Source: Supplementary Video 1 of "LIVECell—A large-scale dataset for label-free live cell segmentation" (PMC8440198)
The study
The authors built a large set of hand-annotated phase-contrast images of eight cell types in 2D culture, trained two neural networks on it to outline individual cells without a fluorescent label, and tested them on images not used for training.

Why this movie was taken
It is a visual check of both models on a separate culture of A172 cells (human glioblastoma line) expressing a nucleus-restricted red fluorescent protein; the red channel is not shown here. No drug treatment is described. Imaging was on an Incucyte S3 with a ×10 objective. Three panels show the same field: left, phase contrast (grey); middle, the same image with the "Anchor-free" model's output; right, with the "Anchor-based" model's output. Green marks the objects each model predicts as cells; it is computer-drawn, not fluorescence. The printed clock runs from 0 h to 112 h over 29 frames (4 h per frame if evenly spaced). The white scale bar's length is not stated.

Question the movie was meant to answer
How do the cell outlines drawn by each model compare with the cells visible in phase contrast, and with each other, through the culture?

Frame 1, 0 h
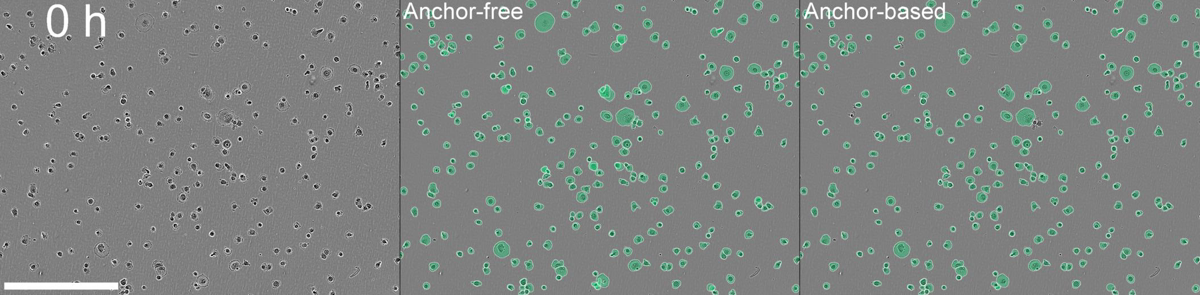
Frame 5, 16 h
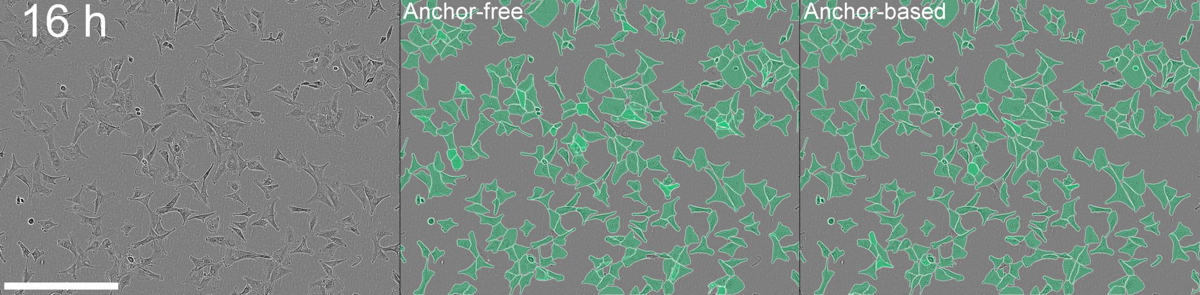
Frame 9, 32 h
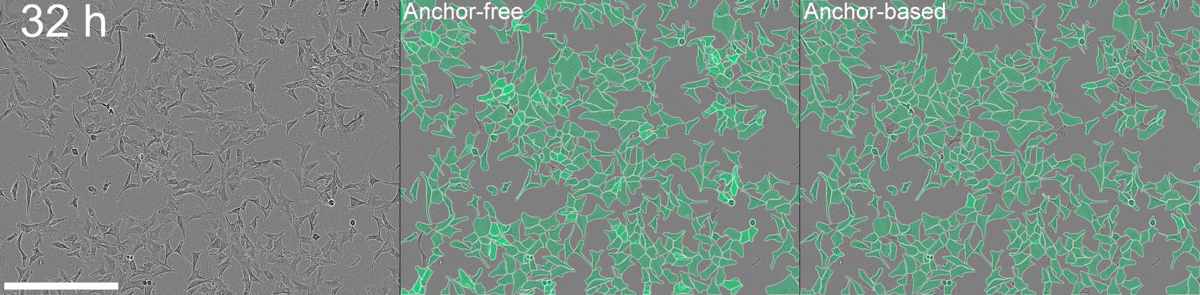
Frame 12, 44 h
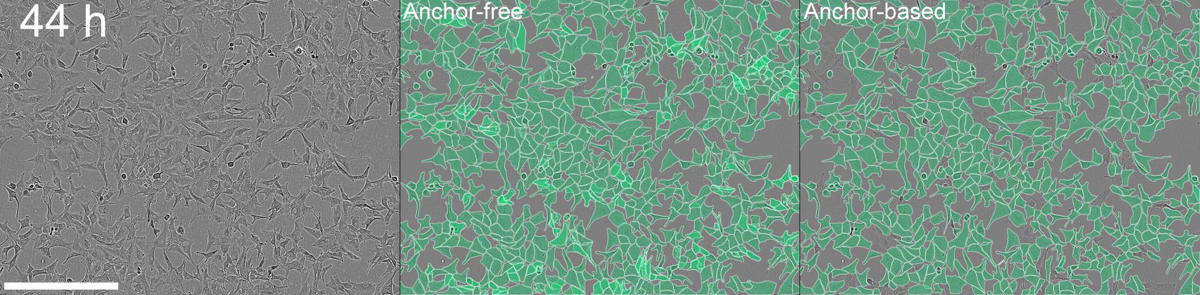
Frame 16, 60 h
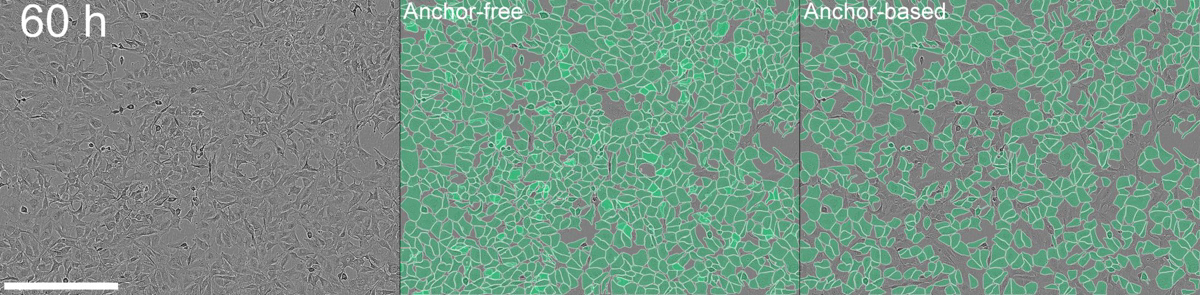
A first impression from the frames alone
A giant cell with a round body on or in it later turns granular and wrinkled and is lost. Frames: this disc is broad and smooth at 4-8 h. It draws nested outlines at 12 h and carries a small ringed round body within its outline at 16 h. At 20 h its site is partly unmarked, with a haloed round body in a textured patch. At 24 h a large outline there contains granular spots, and at 28 h the place holds a rough, wrinkled, unmarked patch. By 32 h only dark streaks remain, and ordinary-sized cells fill the area by 36 h. Established: tumour cells can engulf neighbours (entosis, cannibalism), and polyploid giants can die or divide abnormally. Inference: the giant may have engulfed a neighbour and then degenerated, or failed a division. A dying or mitotic neighbour lying on top, with cells sliding over the giant, is the simpler alternative. The notes follow giants that persist and do not describe this one's fate.

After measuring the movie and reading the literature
Loose round cell ends on a giant cell
In one event in a brain-tumour cell culture, a small round cell that seems never to have spread probably ended up on or in a spreading giant cell and was followed there by granules, but the pictures cannot show whether it was swallowed or lay on top, nor that the giant died.

What cannot be tested comes first. This is one giant and one round body in one movie. Whether the body was inside or on top, dead or alive, and whether the giant died, cannot be decided at one phase plane every 4 h.

When cells are seeded, most flatten within hours and a few do not. This finding is about one that seems not to have, next to an unusually large neighbour.

The giant is real. In the model panels it covers about 4 to 5.7 times the median cell area through 20 h and ranks second to fourth, growing until 16 h and then measuring smaller at 20 h. The round body appears in plain phase contrast at 12, 16 and 20 h, not only in the green drawing. The "nested outlines" at 12 h are drawing errors of one model.

The first reader did not follow the body backwards. The stage jumps by up to 21 pixels between frames, so I aligned them first. A small haloed body then sits just outside the giant at 4 and 8 h, where a lobed clump lay at 0 h. At 12 h that spot is empty and a similar body lies on the giant about 17 pixels away. The match is inference: contrast also changes, and automatic linking failed. No better candidate was seen nearby. So the body is probably an unspread, perhaps dying cell, rather than a healthy neighbour being swallowed or a product of the giant dividing.

Dark granules lie in the body's place at 24 h, and a rough patch at 28 h.

The paper holds some of the hidden red channel. Supplementary Fig. 7 shows nuclei of this field. At 0 h the giant has one dim nuclear signal and the clump a bright one. At 24 h two dim signals lie within a few pixels of the granules. They may be remains of the body, the giant's own nucleus, or both; the print is too small to decide.

The giant's loss is not shown. At 24 h one model still draws a large object there. Later, neighbours hide its edges, and unmarked rough patches are common (11 and 16 by the two models at 28 h). The event did not repeat in the one other movie opened, where a textured A549 giant persists to 36 h, so texture alone need not mean death.

I found no mention of this event in the paper. Uptake of dead cells by adherent cells is well described, as is killing of cells inside hosts; other work allows for overtopped, never-internalised cells. One ambiguous event adds little. The original full-resolution nuclear images would be the direct test.

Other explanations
1. Live engulfment (entosis or cannibalism of a healthy neighbour): about 0.05. For: body within the outline at 12-20 h. Against: already small, round and unspread from 4 h if the link holds; no vacuole or crescent nucleus resolvable.
2. Failed division of the giant: about 0.04. Against: the giant stays flat and large at 8, 12 and 16 h while a much smaller body is present; a mitosis inside a 4 h gap is not excluded.
3. An unrelated floating or mitotic cell landing at 12 h: about 0.15. For: 17 px jump and contrast change. Against: the 8 h body vanishes at the same step and sizes match.
4. The giant itself dies (about 0.2, compatible with any of the above). For: area falls 445 to 380 px at 20 h, rough patch at 28 h, dim nuclear signals at 24 h. Against: its nucleus was dim already at 0 h, a large object is still drawn at 24 h, and overlap explains the disappearance. No test available decides this.
5. Model-drawing artefact: true of the nested outlines and the missing green at 20 h (the anchor-based model fills it), not of the body or granules.

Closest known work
Nearest: PMC7864402 (opened): adherent human cells engulf added dead cells of their own kind within hours. Same: a dead-looking cell meets an adherent cell. Differs: normal lines, stained proof of uptake, no giant host. Left as new here: only a possible giant A172 host, with uptake unproven.
PMC6695441 (opened, only the abstract passage returned): 21 normal lines do this; cancer-cell uptake "described for decades".
PMC9632905 (opened at Methods passages): Incucyte movies of engulfment by senescent tumour cells after doxorubicin; it allows for overtopped but never internalised cells, a distinction this movie cannot make.
PMC5505699 (opened): mitotic entosis in adherent epithelial cells, with inner-cell death and multinucleated hosts. Differs: dividing prey.
PMC5923373 and PMC9865596 (not opened; abstracts): giant tumour cells stay viable; irradiated U-87 and LN-229 lines are enriched for them.

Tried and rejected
Automatic linking of round bodies failed: the detector missed bodies visible by eye (e.g. the 4 h body), and median nearest-neighbour steps were 29-94 px, so the track rests on the stabilised montage read by eye. It therefore gives no chance rate for a body landing on a giant. Counting haloed bodies was threshold-dependent and not used. Raw coordinates were rejected because of stage shifts up to 21 px. A nuclear signal near (324,81) in the 24 h inset was rejected as the giant's because it belongs to an adjoining disc-shaped cell. The literature search found no A172 case, but it covers titles and abstracts only.

